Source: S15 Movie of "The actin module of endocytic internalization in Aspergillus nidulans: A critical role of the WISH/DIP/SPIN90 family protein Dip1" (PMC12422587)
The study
The authors use fluorescent F-actin reporters and mutants of endocytic genes to study how actin works in endocytosis and how this relates to hyphal growth by tip extension.

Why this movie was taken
SlaB (homologue of yeast Sla2) is an essential protein that couples the endocytic coat to actin polymerization. In this strain (label: niiA::SlaB) slaB is driven by a promoter that is off on ammonium and on with nitrate. Spores were cultured overnight on ammonium (no SlaB expression), then shifted to nitrate. The cells express Lifeact-GFP, which binds F-actin; in this fungus it labels cortical endocytic patches, actin cables, contractile rings at septa and a spot at the hyphal apex. Single panel, shown in inverted grey: darker means more Lifeact-GFP. Frames are maximum intensity projections of z-stacks. The printed clock (hh:mm) runs from 00:00 to 07:15; whether zero is the exact moment of the shift is not stated. No scale bar is visible in the frames supplied.

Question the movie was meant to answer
After slaB expression is switched on, what happens, if anything, to F-actin distribution, cell shape and growth, and when?

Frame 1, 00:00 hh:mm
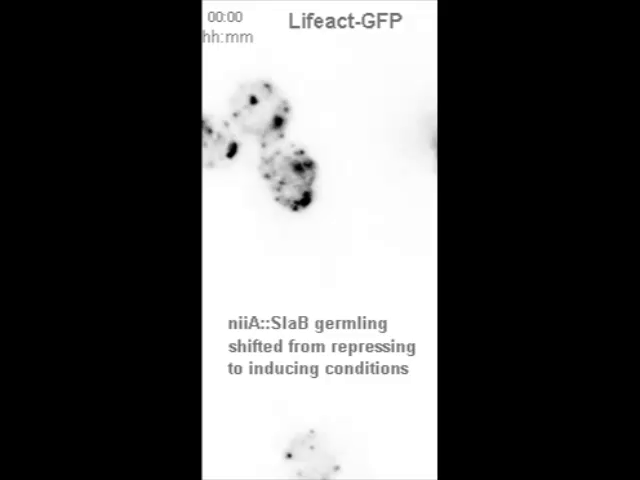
In a growing *Aspergillus* hypha, secretory vesicles add membrane and wall enzymes at the tip, while a collar of cortical actin patches just behind it takes membrane proteins back in by endocytosis, keeping growth focused at one pole. Each patch is normally a brief burst of Arp2/3-driven actin polymerization, and SlaB, which binds both membrane/coat and F-actin, lets that burst pull the membrane inward. Without SlaB, *A. nidulans* can start a polar axis but not hold it, giving abnormal germlings with short tubes (PMC5880334).

These cells look arrested after a night without SlaB: two swollen compartments joined by a narrow neck, probably the spore body and stunted germ tube of one germling, although two joined germlings cannot be excluded. Lifeact-GFP shows that they still polymerize actin, in a few large clumps alongside scattered cortical puncta. The lower lobe holds the most, with a broad mass at its far end and another near its side; no subapical collar is evident.

In the companion recording of a germling lacking SlaB, discrete cortical patches stay in place for a minute or more, so puncta alone do not mean working endocytosis. The clumps could be further stalled actin, or the bar in the neighbouring cell a septal ring seen edge-on.

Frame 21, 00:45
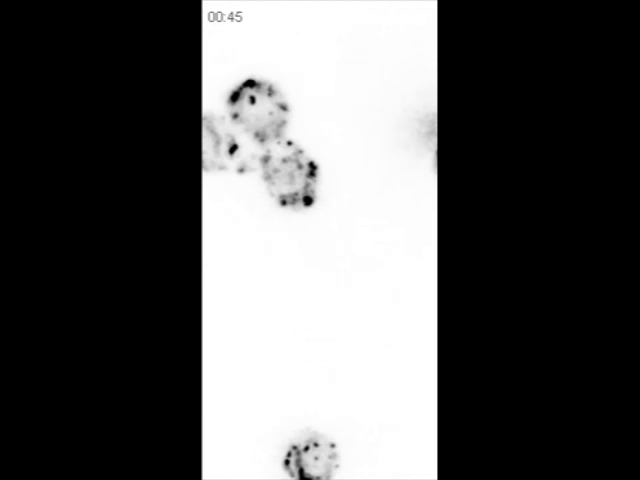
The germlings are reshuffling their actin without yet growing. Both joined compartments keep their rounded outline, and no tube emerges. The upper cell loses the large clump beside the neck within 15 minutes, shows new foci along that flank, and by 00:45 has concentrated F-actin on the cortex of its opposite pole. Its actin machinery is therefore active but does not hold one site, as if the polarity site were wandering. The lower lobe loses its broad inner mass, while its side and end clumps persist, more confined to the cortex.

Two structures barely move: the spot inside the upper cell and the neighbour's bar, which shortens somewhat. Septal actin rings normally constrict within minutes, so 45 minutes of persistence weakens the septum reading and fits stalled actin better.

New SlaB may be accumulating, but this redistribution could equally be what SlaB-starved cells do anyway. At 15-minute sampling, the lifetimes of endocytic patches, normally seconds, remain invisible.

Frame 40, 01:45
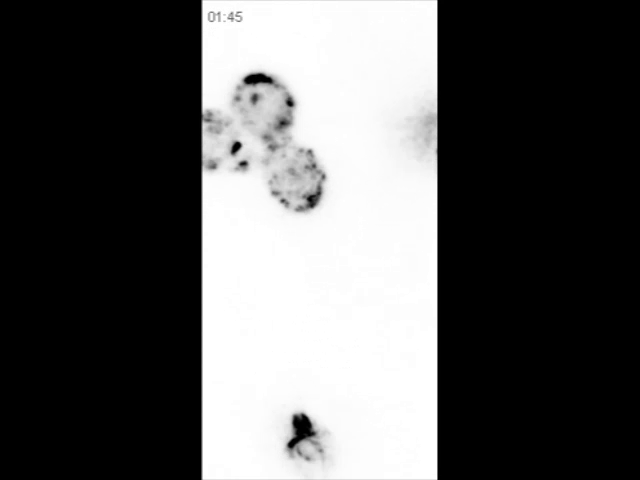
The swollen germling still fails to hold an axis of growth. Its upper cell concentrates F-actin at the outer pole, then also beside the neck at 01:15 and along the flank at 01:30. By 01:45 those sites have shrunk and a broad cap lies at the outer pole, with no bulge beneath it. This supports competing, unstable polarity sites, a known consequence of SlaB depletion (PMC5880334). The lower lobe swings between a cortex studded with puncta at 01:00, a large distal clump at 01:30, and puncta with a modest distal crescent at 01:45. The puncta are not evidence of recovery, because cells without SlaB carry them too, and turnover is not resolved here.

The separate lower germling changes most: its scattered puncta give way to actin biased to one side, then abruptly to a dense mass projecting beyond the round body above a curved band. This could be an emerging tube, though rotation or cell collapse could look similar.

The neighbour's bar stays in one place, again consistent with stalled actin.

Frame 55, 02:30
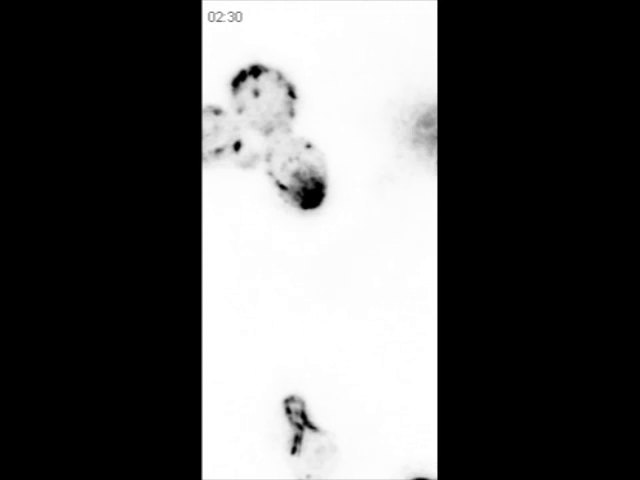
Two cells now commit their actin to one site. The lower lobe clears most puncta from its remaining cortex and builds a distal actin mass, present by 02:00 and denser at 02:15 and 02:30, with streaks reaching inward that may be cables. Its pole was already favoured at 01:45, and holding it for three samples suggests polarity is stabilizing. No tube projects yet, so this could still be a large stalled assembly.

The separate germling goes further: its tip has advanced at every sample since 01:45, by 02:15 puncta outline both a rounded body and a small protrusion, and by 02:30 a longer finger is lined with patches while the body is nearly empty. This favours an emerging germ tube over collapse. Emergence is not in itself evidence of SlaB, since *A. nidulans* can start a tube without it; maintaining the tube is the real test (PMC5880334).

The upper cell lags: its cap breaks into several clumps spreading along the outer cortex, with flank foci persisting. The internal spot and the neighbour's bar remain, the latter more compact, showing that recovery is uneven.

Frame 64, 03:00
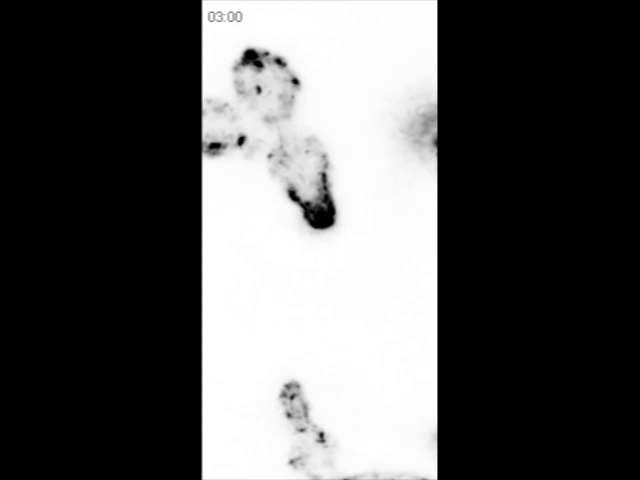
The lower lobe now converts its stable polarity site into growth. At 02:45 F-actin forms a dense distal cap joined by thick strands along the flanks, probably cables or patches merged in projection; by 03:00 the pole has lengthened and narrowed into a blunt outgrowth, with patches along both sides and a sparsely labelled rear. Cables could guide secretory vesicles to this pole, while restored SlaB may let endocytic patches recycle membrane around it. This weakens the earlier alternative of a purely stalled assembly, although actin still fills the tip rather than forming a clear subapical collar.

The separate germling's tube lengthens modestly. Its streaks give way to a brief knot at the tube base, then to discrete puncta throughout the tube, and foci return to the body, so the emptiness at 02:30 was temporary.

Another hypha is already running along the edge of the field: its dense actin mass, just visible at 02:30, advances by more than a tube width at 02:45 and leaves a patch-dotted shaft by 03:00. Its earlier history is unseen. The upper cell keeps coarse clumps mostly at its outer pole without a tube, and the neighbour retains its bar and gathers another clump nearby.

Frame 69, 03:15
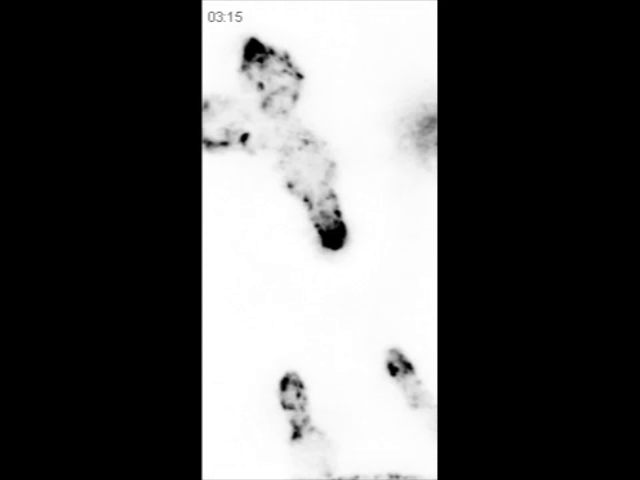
The lower lobe is now extending a true germ tube: its tip advances by roughly a third of the lobe's width in 15 minutes, and the tube narrows behind a compact F-actin cap. The thick flank strands resolve into separate cortical foci, which favours merged patches over cables for much of that signal at 03:00. Sustained polarity probably focuses secretion at this pole, perhaps with restored SlaB supporting endocytosis beside it. In *Neurospora crassa*, young germ tubes also carry an apical cap of endocytic patches, and a collar appears only when extension speeds up (PMC12387980), so the filled apex may mark a young, slow tip.

The upper cell begins to catch up, gathering its outer-pole clumps into one dense mass on a small, pointed bulge. Its internal spot and the neighbour's bar persist, so growth resumes without clearing every older assembly.

The separate germling's tube lengthens slightly, with patches along it and a renewed cluster at its base, while its body fades. A second fast hypha enters near the opposite edge of the field. Its apex is pale with dense F-actin on both flanks just behind, a collar-like pattern; extension of this scale in 15 minutes is plausible, since *A. nidulans* hyphae can grow about 1 µm/min (PMC5880334).

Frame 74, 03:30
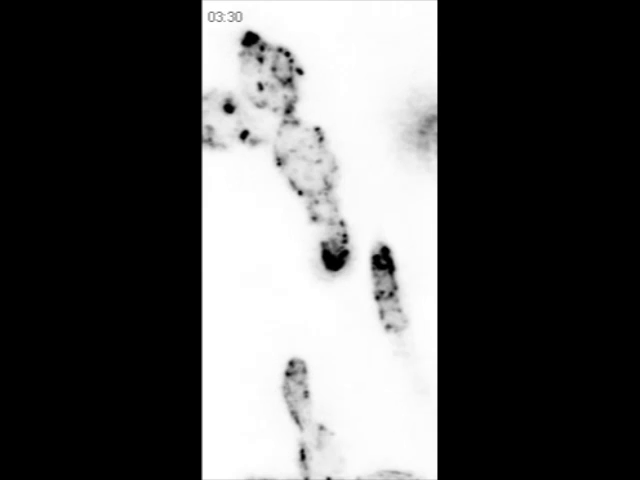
Polarity is now sustained growth in several cells. The lower lobe's tube advances again, at about the same pace as in the previous interval, and its solid cap opens into a crescent with arms along the flanks and separate cortical puncta behind. That is a step from cap toward collar, but F-actin still covers the tip, and nothing here reports whether the patches are internalizing membrane.

The upper cell condenses its broad pole mass into one compact focus on a slightly extended point, with small puncta over the rest of its cortex and a second internal spot beside the old one. The neighbour keeps its bar unchanged in place, and a separate, rounder and larger focus appears in the same cell.

The tube near the edge advances about four tube widths along its own axis, with its former tip position now along its trailing shaft, as expected of growth. It outpaces the lower lobe's tube about fivefold, and its tip actin is a loose ring with one lobe reaching the apex. The separate germling's tube lengthens by about half a tube width, with weaker tip actin.

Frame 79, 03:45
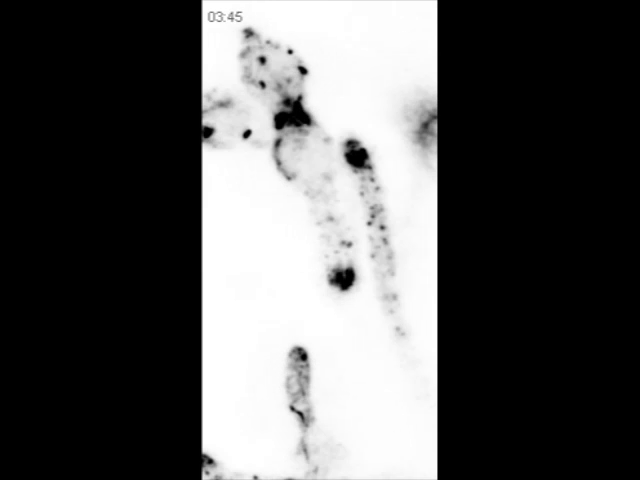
The fastest cell now looks like a hypha. The tube near the edge advances another four to five tube widths, with its shaft lying where the tip was at 03:30, so growth now fits better than movement into focus. Its apex is paler than the dense F-actin just behind it, as it was when it entered at 03:15, and discrete puncta dot the shaft. This recurring collar-like pattern suggests that endocytosis is organized behind a secreting tip, and it goes with the fastest extension in the field.

The lower lobe's tube grows more slowly, by under one tube width, and keeps F-actin packed in its tip while its rear patches thin out.

The upper cell loses its polar focus as a large, lumpy mass fills the neck, so I read its commitment at 03:30 too early. This could be a relocated polarity site or early septal actin.

The separate germling lengthens by about half a tube width; fine strands, probably cables, fill its tube, and a sharp oblique bar at the base may be a forming septal ring. The neighbour's bar persists.

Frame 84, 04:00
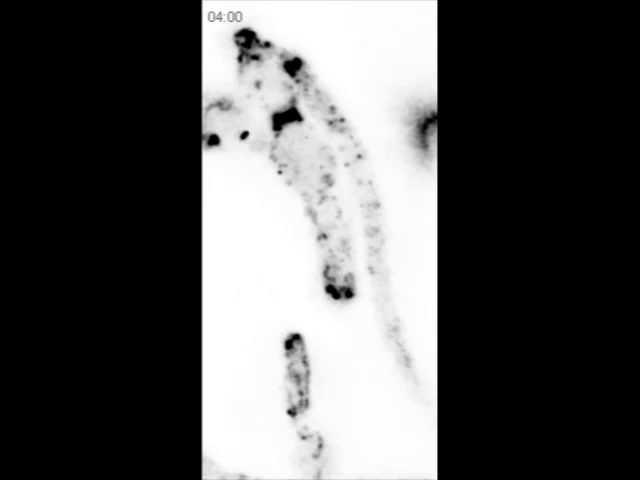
The fast tube keeps extending at full pace, advancing roughly four tube widths and curving alongside the upper cell, with small patches along its shaft. A dense F-actin mass now fills its tip, although overlap with the upper cell's flank focus may contribute, so its collar-like pattern is not stable.

The upper cell rebuilds F-actin at its outer pole while the neck mass compacts into a sharp-edged band across the junction. This favours septal actin over a relocated polarity site: in *Neurospora crassa* a loose tangle of actin cables condenses into the contractile ring (PMC4011870), and in *A. nidulans* myosin II strings coalesce in the same way (PMC3281053). A stalled aggregate remains possible. Its internal foci dim, through clearance or loss of focus.

The lower lobe's tube grows little, while its packed cap breaks into discrete foci and its curved flank band gives way to puncta. Whether these are productive endocytic sites is not visible. The separate germling lengthens by about half a tube width. Its basal bar shrinks to an off-centre spot, leaving ring constriction unproven. The neighbour's bar persists.

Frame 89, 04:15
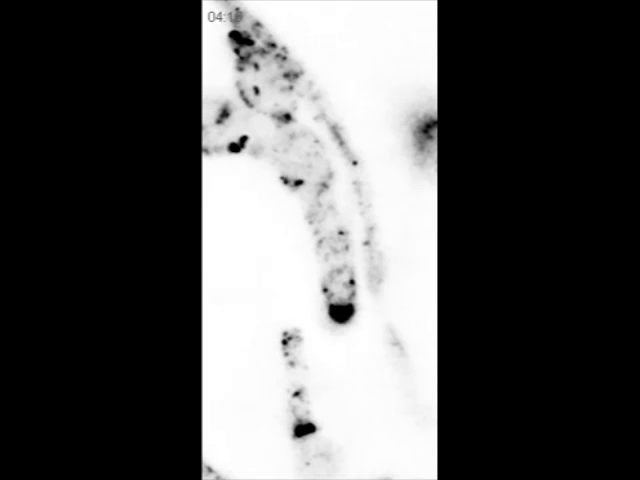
The neck of the joined pair has probably completed a septal actin cycle. The sharp band across the junction falls within 15 minutes to a small, weak spot, as expected when a contractile ring closes and disassembles; Lifeact-labelled rings in *A. nidulans* vanish some 15–20 minutes after a septum becomes visible (PMC4860496). If the pair is one germling, this septum lies at the base of its first germ tube.

The lower lobe's tube speeds up, advancing nearly one tube width. Its tip foci merge into a dense apical cap with discrete patches just behind, so polarity is held but a clear collar is still missing. A small new cluster on the lobe's flank could be a second polarity site.

The separate germling barely lengthens while its tip actin thins to scattered foci and a dense bar appears across the tube base, where the first septum commonly forms. Actin may be diverted from tip to septum, or the earlier basal assembly may be re-forming.

The fast tube's tip mass has gone from beside the upper cell, leaving patches and a fine, cable-like streak; at its recent pace, the tip probably left the field. The upper cell's polar mass has partly dispersed into puncta, but its internal foci are dark again in the same places, so their dimming at 04:00 was not clearance.

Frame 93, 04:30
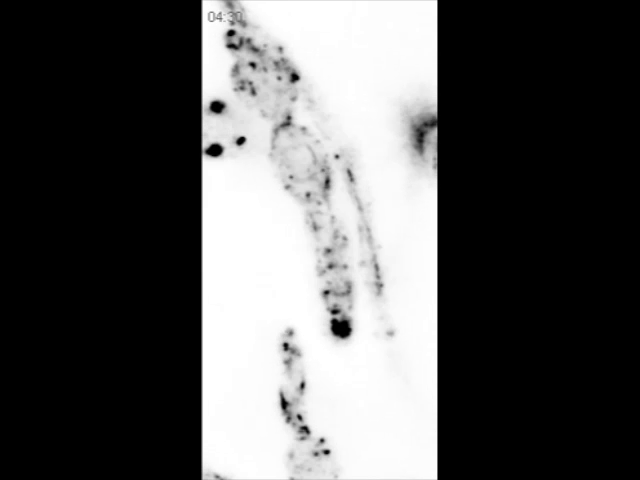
The lower lobe is keeping its growth axis while F-actin spreads into small cortical patches. Its tube advances another half tube width or so, slower than in the last interval, and its smooth apical cap becomes a lobed mass with separate foci just behind. Puncta now dot more of the tube and body. Patches alone could be stalled, since cells lacking SlaB have them too; what distinguishes this cell is that the tube keeps extending, as expected if endocytosis now helps to maintain polarity. A clear subapical collar is still missing. The flank cluster I considered a second polarity site has dispersed.

The separate germling's tip stays put while its dense basal bar is replaced by streaks and foci along the tube and base. The bar may have been a contractile ring that closed, but its repeated appearance and loss also fit unstable actin.

The upper cell's polar mass shrinks into a few foci as puncta spread over its cortex. The fast tube's shaft carries a long, thin F-actin streak, probably a cable, that could support transport toward its distant tip. The neighbour keeps its small fixed bar and two larger, rounded clumps, so its recovery still lags.

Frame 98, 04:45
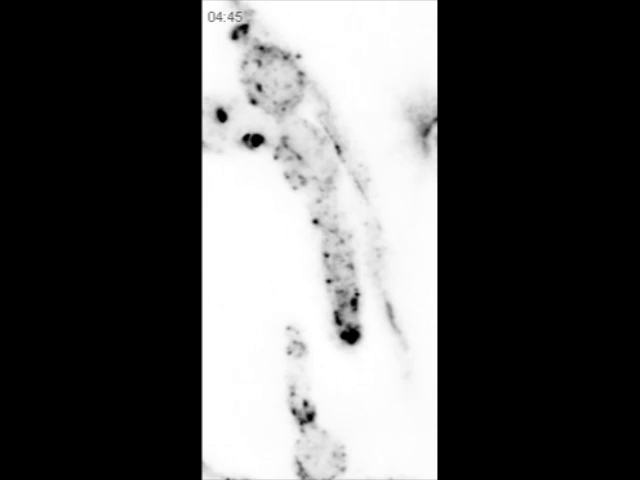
The lower lobe's tube is redistributing F-actin around its tip more than it is growing. Most of the tip's advance comes with a shift of the joined pair, leaving little clear extension. The apical mass stays dense, but stronger foci now sit along both flanks just behind it, with small patches down the shaft. This is the best approach yet to a subapical collar in this tube, but the apex has not cleared.

The upper cell shows a rounder outline studded with cortical puncta, and its strongest actin has gathered on a narrow point at the outer pole. It may be repolarizing there, though it has lost such a focus before. The neck band is gone, consistent with completed septation.

The separate germling still does not lengthen: its tip actin weakens while foci cluster at the tube base and ring the body, so patches alone do not guarantee growth. The fast tube's streak breaks into separate segments, suggesting cable remodelling. In the neighbour, one round clump stays apart while the other lies against the fixed bar, so the apparent fusion is probably just contact.

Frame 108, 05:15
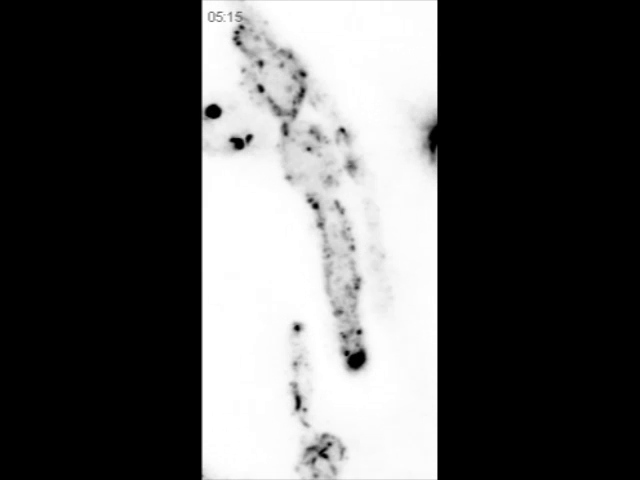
The lower lobe's tube resumes extension after first rearranging its tip. It advances only slightly by 05:00, while the apical mass breaks into a deep cluster of coarse foci. It then gains roughly two-thirds of a tube width by 05:15, as F-actin condenses into one compact apical mass. The newest segment is narrower than the shaft behind, suggesting more focused secretion. Discrete patches line both walls, but the collar-like arrangement at 04:45 did not hold. A thin transverse band crosses the tube base at 05:00 and is gone by 05:15, possibly a brief septal ring.

The upper cell's polar focus opens into puncta around a short, blunt outgrowth, consistent with a second tube, although the fast hypha may overlap it. Patches now also line its tapered neck end.

The separate germling's tip gains a focus with at most slight lengthening. Its dense basal bar returns, then gives way to a longitudinal streak. That recurs too often for one clean ring, yet the body now has its own rounded outline below the tube base, so a septum there cannot be excluded. The body fills with tangled strands, perhaps cables. The neighbour's clumps reshape but remain coarse.

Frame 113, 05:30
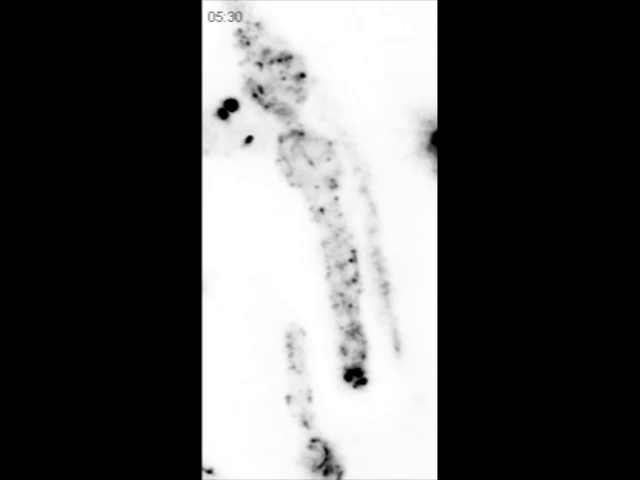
The lower lobe's tube keeps extending while loosening its tip actin again. It gains about half a tube width after allowing for a slight shift of the pair, and the compact apical mass splits into several coarse foci. Condensed and clustered tips have now both accompanied growth, so extension does not depend on one apical arrangement, and a clear collar is still missing. Behind the tip, small patches spread more evenly along the shaft, consistent with SlaB-supported endocytosis. Fine curved strands, probably cables, cross the lobe beneath a short band near the neck.

The upper cell trades its strong neck-end lining for scattered puncta, and its outgrowth barely changes. The separate germling's tube still does not lengthen: its streak and tip focus give way to patches along both walls, while curved strands persist in the body. The neighbour's two large clumps come together as an abutting pair, clear of the small bar, which has not moved. It therefore holds two kinds of persistent actin, one mobile and one fixed, and neither disperses into patches.

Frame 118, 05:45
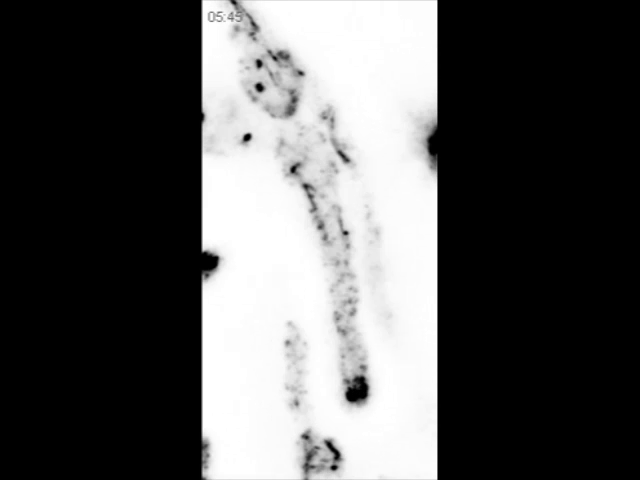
The lower lobe's tube keeps growing while F-actin in the older part behind it shifts into longer bundles. The tip gains a little over half a tube width, and its coarse foci pack back into one dense mass with separate foci at its rear. Condensing and loosening thus alternate during steady growth, still without a clear collar. Fine patches cover the shaft, as expected if SlaB supports endocytosis, but thick strands now line the tube base, probably cables that could carry vesicles tipward. The short neck band has gone.

The upper cell's neck end is now rounded and lined by a smooth cortical crescent, fitting a sealed septum. Long strands run from its outer pole, though the overlapping fast hypha, which also carries a thick bundle beside the lobe, may contribute.

The separate germling's tube keeps its patches without lengthening, while its body forms a heavy curved strand. The neighbour's abutting clumps disappear, perhaps moved out of the field or disassembled; its fixed bar persists. A dense F-actin mass appears at the edge below it, possibly another hyphal tip.

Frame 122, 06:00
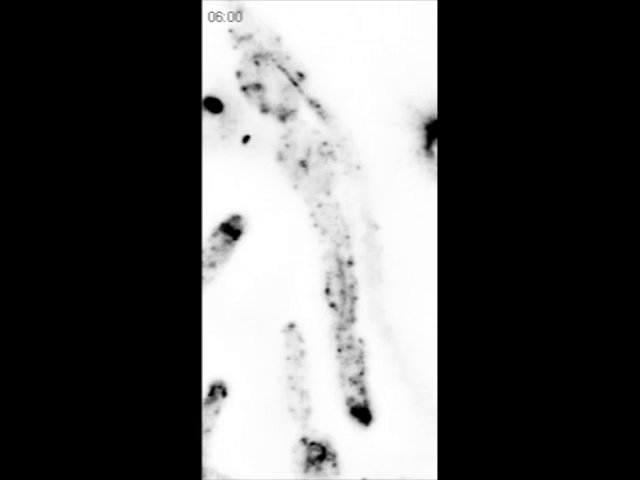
Two more hyphae now extend into the field with actin arranged much as in young or mature tips. The edge mass I tentatively called a tip is one: it advances roughly two tube widths, and its densest F-actin forms a band just behind a paler apex, as wild-type hyphae show in projections from a companion recording and as the first fast hypha did on entering. A second, lower tip carries an arch of actin around a paler core; its apex is covered, so it is closer to a cap than a collar.

The lower lobe's tube gains almost a full width, faster than in the last interval, yet its apex remains packed with actin. Its basal strands give way to sparse puncta while fine longitudinal strands appear mid-tube, probably cables being remodelled.

The upper cell's neck crescent breaks into coarse foci. The separate germling still does not lengthen; its body strand curls into a tangle. The neighbour's missing clump returns as a solid oval, so it had probably left the field rather than disassembled, and that cell still lags.

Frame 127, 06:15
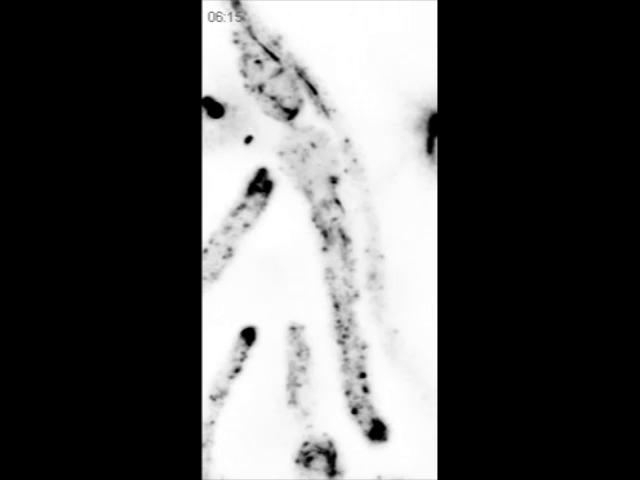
The entering hyphae are growing at more than twice the pace of the lower lobe's tube, showing how unevenly the cells grow. The upper entrant advances about two tube widths and the thinner, lower one three to four. Their F-actin leaves no pale apex: the upper tip holds a lobed mass and the lower one a compact cap, with discrete patches along both shafts. The upper tip's collar-like pattern at 06:00 was therefore transient, and rapid extension does not require one in these snapshots. Secretion is probably sustained at these tips, with SlaB-supported endocytosis nearby, though neither is seen directly.

The lower lobe's tube gains roughly three-quarters of a width and bends slightly, keeping its dense cap above coarse foci. Short strands return to its base, probably remodelled cables. The upper cell's neck actin gathers again into a dense, hooked patch, while the fast hypha beside it thickens its longitudinal bundles, probably cables.

The separate germling remains stalled as its tangle opens into peripheral strands, and the neighbour keeps its coarse clumps.

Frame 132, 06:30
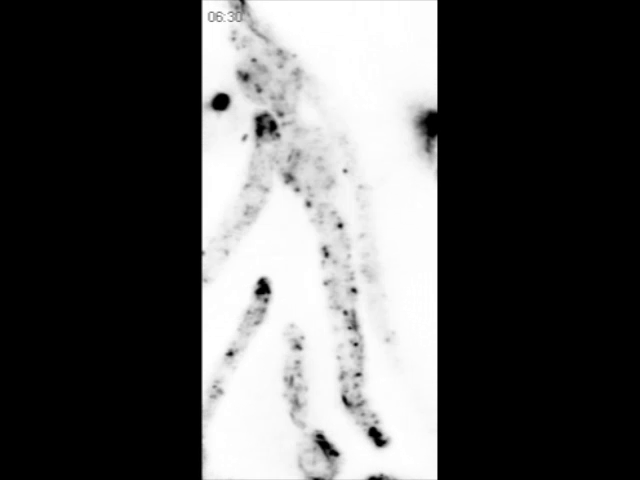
The upper entering hypha drives its growth straight to the joined pair, its tip advancing just under two tube widths, the same pace as before, to lie beside their neck. Its lobed apical mass opens into a broad horseshoe of F-actin around a paler centre, so a more collar-like pattern returns during fast extension, as expected if tip actin keeps remodelling around the secreting apex. The tips may only overlap in projection, and nothing shows fusion. The lower entrant gains two to three widths behind its compact cap.

The lower lobe's tube grows more slowly, and its newest segment is narrower than the shaft. Its basal strands give way to cortical puncta, and the upper cell's hooked neck patch and the adjacent hypha's thick bundles largely vanish, showing how readily these assemblies come apart.

The separate germling stays stalled while its strands gather into a dense bar along one side of the round body. The bar lies in the body rather than across the tube base, so it does not look septal. In the neighbour, the small fixed bar shrinks and pales for the first time, possibly beginning to clear, or losing focus, while the larger clump persists.

